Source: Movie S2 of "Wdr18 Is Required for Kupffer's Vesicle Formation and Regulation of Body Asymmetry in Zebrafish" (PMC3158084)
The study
The authors use antisense morpholinos, injected at the one- to two-cell stage, to knock down wdr18, which encodes a WD-repeat protein, and examine left-right body asymmetry. Kupffer's vesicle is a small, fluid-filled, ciliated organ in the early embryo; rotating cilia inside it normally drive a directional fluid flow.

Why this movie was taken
It is the knockdown half of a pair; the other movie shows a wild-type control. A live wdr18 morphant embryo had 0.5 µm fluorescent microspheres injected into Kupffer's vesicle at about the 3- to 6-somite stage (the methods say 6-somite). The beads are tracers for fluid movement and do not label cells or cilia. Single greyscale panel, beads bright on a dark background, widefield fluorescence microscope with a 20x objective. The file has 159 frames, 276 by 242 pixels. Frame interval, playback speed, scale, embryo orientation and which of the two wdr18 morpholinos was used are not stated for this movie; no clock or scale bar is visible in the frames supplied.

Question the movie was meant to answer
How, if at all, do the beads move inside the vesicle of this embryo?

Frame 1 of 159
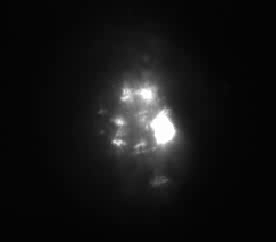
Kupffer's vesicle is a fluid-filled sac lined by epithelial cells, most of which extend a single cilium into the lumen. In wild-type zebrafish the motile cilia rotate, mostly tilted toward the dorsal side along the vesicle wall (PMC5544429), and together drive an anticlockwise current, seen from the dorsal side, that runs faster across the anterior part, where it heads leftward. Lining cells read this bias, and Charon/Dand5, a Nodal antagonist, falls on the left, letting southpaw expression spread through the left lateral plate mesoderm.

At this scale viscosity dominates, so beads follow the fluid almost without inertia and stop when the cilia stop pushing. The embryo is therefore being asked whether its wdr18-depleted vesicle still makes a current: coherent circling would say yes, aimless wandering would point to thermal motion alone, and beads that keep their places would point to clumping or attachment to the wall.

The vesicle has received its tracer, but the beads are unevenly spread: several small clusters lie around a dimmer central area, probably the lumen, and one saturated mass sits at one side. That mass is probably aggregated beads, perhaps lodged against the lining or left at the injection site, and it may report flow poorly. The cells, cilia and vesicle wall are unlabelled, and a single frame cannot yet show whether the fluid is moving.

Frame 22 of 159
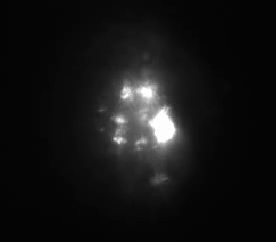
The morphant vesicle shows no sign of circulating its contents over this interval. The bead clusters keep the same arrangement around the dim centre, and none travels along the wall or crosses the lumen. All of them, including the faint ones farther out, shift slightly the same way, which points to the embryo or stage drifting rather than to fluid flow.

Only small local changes remain: the cluster opposite the paired ones changes outline, the faint streak beside it fades, and a speck next to the large aggregate becomes hard to separate from it. These changes are gradual, without the restless jitter of freely diffusing beads. Loosely held beads that are weakly stirred could do this, but so could a slight focus change.

The simplest reading is that the cilia are not driving a strong, coherent current, whether because they are few, short, immotile or uncoordinated; unlabelled cilia leave these open. Stuck clusters would also stay put in moving fluid, so freely suspended beads are the more telling test.

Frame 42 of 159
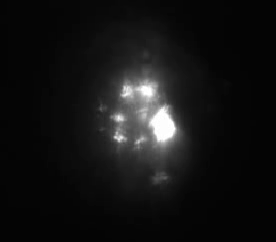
The morphant vesicle still is not circulating its contents: every main cluster keeps its neighbours and its place around the dim centre throughout, and none advances along the lining. The clusters again creep together by a similar small amount, the large aggregate included, so the embryo or stage is probably still drifting. A current that turned the lumen as a whole should instead move beads on opposite sides in opposite directions.

Small aggregates do change shape in place. The one opposite the pair becomes more slanted, and late in the interval a faint speck outside the side clusters broadens without travelling. These changes build up slowly, so loosely held beads shifting, an isolated beating cilium, or a small tilt or focus change fit better than free thermal motion.

If flow is truly this weak, the lining cells would lack a consistent left-biased cue. In other zebrafish with defective vesicle flow, Charon asymmetry is reduced and organ sidedness becomes unreliable (PMC5608511); neither is measured here.

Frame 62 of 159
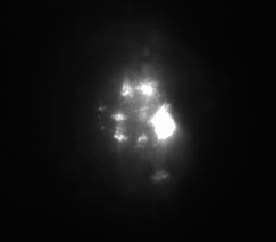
The morphant vesicle continues without visible circulation: the paired clusters, the side clusters and the large aggregate keep their arrangement, and the faint streak in the central area stays in place too. Anything suspended there should have been carried off by even a modest sustained current, though the streak could be beads resting on the roof or floor of the vesicle.

The clearest change is in the small aggregate opposite the pair. It gradually goes from a slanted shape to a compact arch, while a faint piece beneath it separates and then fades. The piece is not seen travelling along the lining. Because this happens slowly and largely in one direction, rapid thermal jiggling explains it less well than slow rearrangement of loosely held beads or a gradual tilt or focus change. The faint specks outside the side clusters become more pointlike, which favours focus. The upper one also nearly stops sharing the creep of everything else, so it probably sits in tissue at another depth or outside the vesicle that is moving differently. Weak local stirring by a few cilia remains possible, but no vesicle-wide flow is evident.

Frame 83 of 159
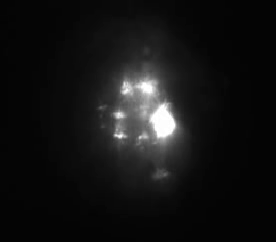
The morphant vesicle still shows no circulation: the paired clusters, side clusters and large aggregate keep their relative places, with only the same slow shared creep seen before. With every main group holding station this long, strong vesicle-wide flow looks increasingly unlikely, though beads lodged on the lining would stay put even in moving fluid.

The small aggregate opposite the pair keeps its arch, but faint material reappears beneath it and resolves into a short trail of specks, the farthest pointing away from the central area. That is not the path of a current following the wall. Beads loosening and spreading slowly could produce it, as could beads at another depth coming into focus. The thin streak in the central area meanwhile fades into a diffuse patch without moving sideways, so it gives no sign of being swept away. Opposite changes in sharpness at the two sites favour a slight tilt or depth shift, although weak local stirring is not excluded.

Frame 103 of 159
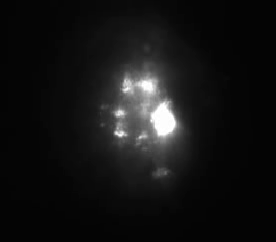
The morphant vesicle still does not circulate its contents. Its paired clusters, side clusters and large aggregate keep their spacing and share only the same slow creep. The diffuse patch in the central area also stays put, so nothing visible there is being carried off.

The small aggregate opposite the pair opens from its arch back into a slanted shape, like the one it had earlier, while the trail beneath it blurs. That return weakens my earlier reading of a slow, one-way rearrangement; a loosely held clump rocking in place, or a small reversible tilt or focus change, now fits better.

A speck also becomes distinct on the lumen-facing edge of the large aggregate and remains there. It is probably a bead or small clump attached to the mass, so its failure to leave says little about weak flow. Slight ciliary stirring is still possible, but these beads give no evidence of a sustained directional current.

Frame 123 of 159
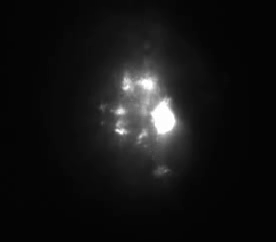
The morphant vesicle still holds its beads in place. The paired clusters, side clusters and large aggregate keep their spacing while creeping slightly together, and none circles the lumen; only the upper faint speck outside the side clusters stays behind, as it would if it lay in different tissue. In other work, wild-type flow averages roughly ten micrometres per second (PMC5608511), enough to cross a vesicle about fifty micrometres wide (PMC4980428) in several seconds. Without a frame interval I cannot put an upper limit on the speed here, and only about one frame in three carries a new image. Even so, in the paired wild-type movie a bead clump goes well over half way round the lumen in a similar number of distinct images, so the lack of net transport argues against a sustained current.

The small aggregate opposite the pair gradually steepens without leaving its site. The lower side cluster develops a faint hook, and the diffuse central patch lengthens into a weak band toward the pair. These slow changes share no circular direction, so loosely held clumps shifting, or a small tilt or focus change, fit better than flow. The speck on the large aggregate blends back into its edge and is not seen being carried away. Weak local ciliary stirring remains possible.

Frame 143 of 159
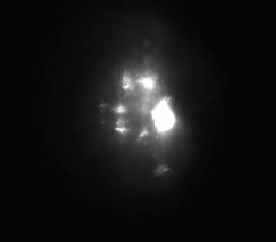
The morphant vesicle still shows no net transport of its contents: the paired clusters, side clusters and large aggregate keep their spacing and share another small creep, and the central band stays where it was.

Only the small clumps change, and they do so in place. The aggregate opposite the pair gathers into a brighter head with a fainter tail, while the speck beneath it fades. The hook on the lower side cluster softens into a rounded patch above a thinner, flatter bar. Because some parts sharpen as others blur and nothing moves along the wall, a slight tilt or depth change, or loosely held beads settling, explains this better than flow.

A failed current need not mean immotile cilia. The lining derives from dorsal forerunner cells, and in other zebrafish studies disrupting their clustering or number leaves a small or poorly ciliated vesicle. Wdr18 loss could act at that step or on the cilia themselves; these beads cannot tell which.

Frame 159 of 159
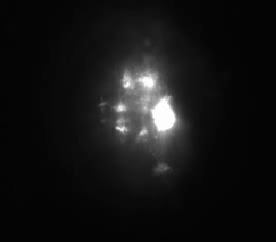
The morphant vesicle ends the movie without visible circulation. Its paired clusters, side clusters and large aggregate keep their spacing and share one last slight creep, and no bead advances along the lining. The aggregate opposite the pair broadens into a wedge over the same site, the bar of the lower side cluster tilts, and the central band becomes patchier. A few faint specks emerge beside the base of the large aggregate but do not stream away, so a small depth change explains them as well as loosening beads.

Free 0.5 µm beads in watery fluid should diffuse about a micrometre in a second, so such gradual changes suggest that most of these beads are clumped or attached. That also limits the test: the movie supports absent or severely reduced directional flow in this embryo, but adherent beads could miss a weak current. Whether the cilia are too few, too short or not beating requires imaging them directly.

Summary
Kupffer's vesicle normally turns ciliary rotation into a directional fluid current, which its lining cells convert into left-biased Nodal signalling. At this scale viscosity dominates, so free beads should follow the fluid and stop when the cilia stop driving it.

From frame 1 to frame 159, this wdr18 morphant vesicle showed no visible circulation. The paired clusters, the side clusters and the large saturated aggregate stayed in the same order around a dim centre, probably the lumen, and none travelled along the lining. All these groups and the patch far beyond them crept steadily toward the pair's side, in total by about a quarter of the distance between the pair and the aggregate opposite, which points mainly to embryo or stage movement. Small changes occurred in place: the aggregate opposite the pair went from slanted (frame 42) to arched (83), steeper (123) and wedge-shaped (159), while the central streak faded into a patchy band. Loosely held beads or slight tilt or focus change probably explain these. Frame interval is unknown, and only about one frame in three carries a new image, so the changes cannot be timed in seconds.

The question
The beads in this embryo do not circulate. They creep together, and some clumps change shape in place. Frames 1, 42, 83, 123 and 159 show the same arrangement, with no bead moving around the vesicle and no opposite motion on opposite sides. In the paired wild-type movie, by contrast, bead clumps visibly circle the lumen anticlockwise in the image, one of them through well over half a turn in about as many distinct images as this whole movie holds. A bright clump beside the lumen stays put there, so stationary beads alone do not prove still fluid; what the morphant lacks is any bead that travels.

The movie answers the question clearly for visible bead movement, but only partly for fluid flow. It supports absent or severely reduced directional flow. However, most beads look clumped or attached and could miss a weak current, the lumen boundary is not visible, and the two movies may not share a time base. One embryo of each kind cannot tie the defect to wdr18 loss or separate missing, short, immotile and uncoordinated cilia.

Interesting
First, the creep is not perfectly uniform. Between frames 1 and 159 the lower side cluster and the aggregate opposite the pair move slightly toward the side of the large aggregate, a faint spot beyond the pair moves a little farther than the rest, and the upper faint speck outside the side clusters moves only about half as far. These differences do not form a circle, so they are not a slow current. The vesicle or surrounding tissue may be deforming, or the embryo tilting with beads at several depths. Confidence is moderate that the motion is uneven and low about why; membrane-labelled three-dimensional imaging would separate these.

Second, the aggregate opposite the pair changes shape partly reversibly, while the paired clusters change less. A few motile cilia might be stirring it locally, although focus change is at least as likely. Confidence is low; high-speed imaging of Arl13b-GFP cilia beside beads would test this.

Third, most beads fail to show free diffusion. They may stick to the lining, clump, or lie outside a small lumen; the outlying patch suggests some are outside. I am fairly confident that they are constrained, but not why. Passivated beads, a lumen dye and confocal imaging, with several control and morphant embryos at one known frame rate, would help; counting dorsal forerunner cells could test for a small vesicle.

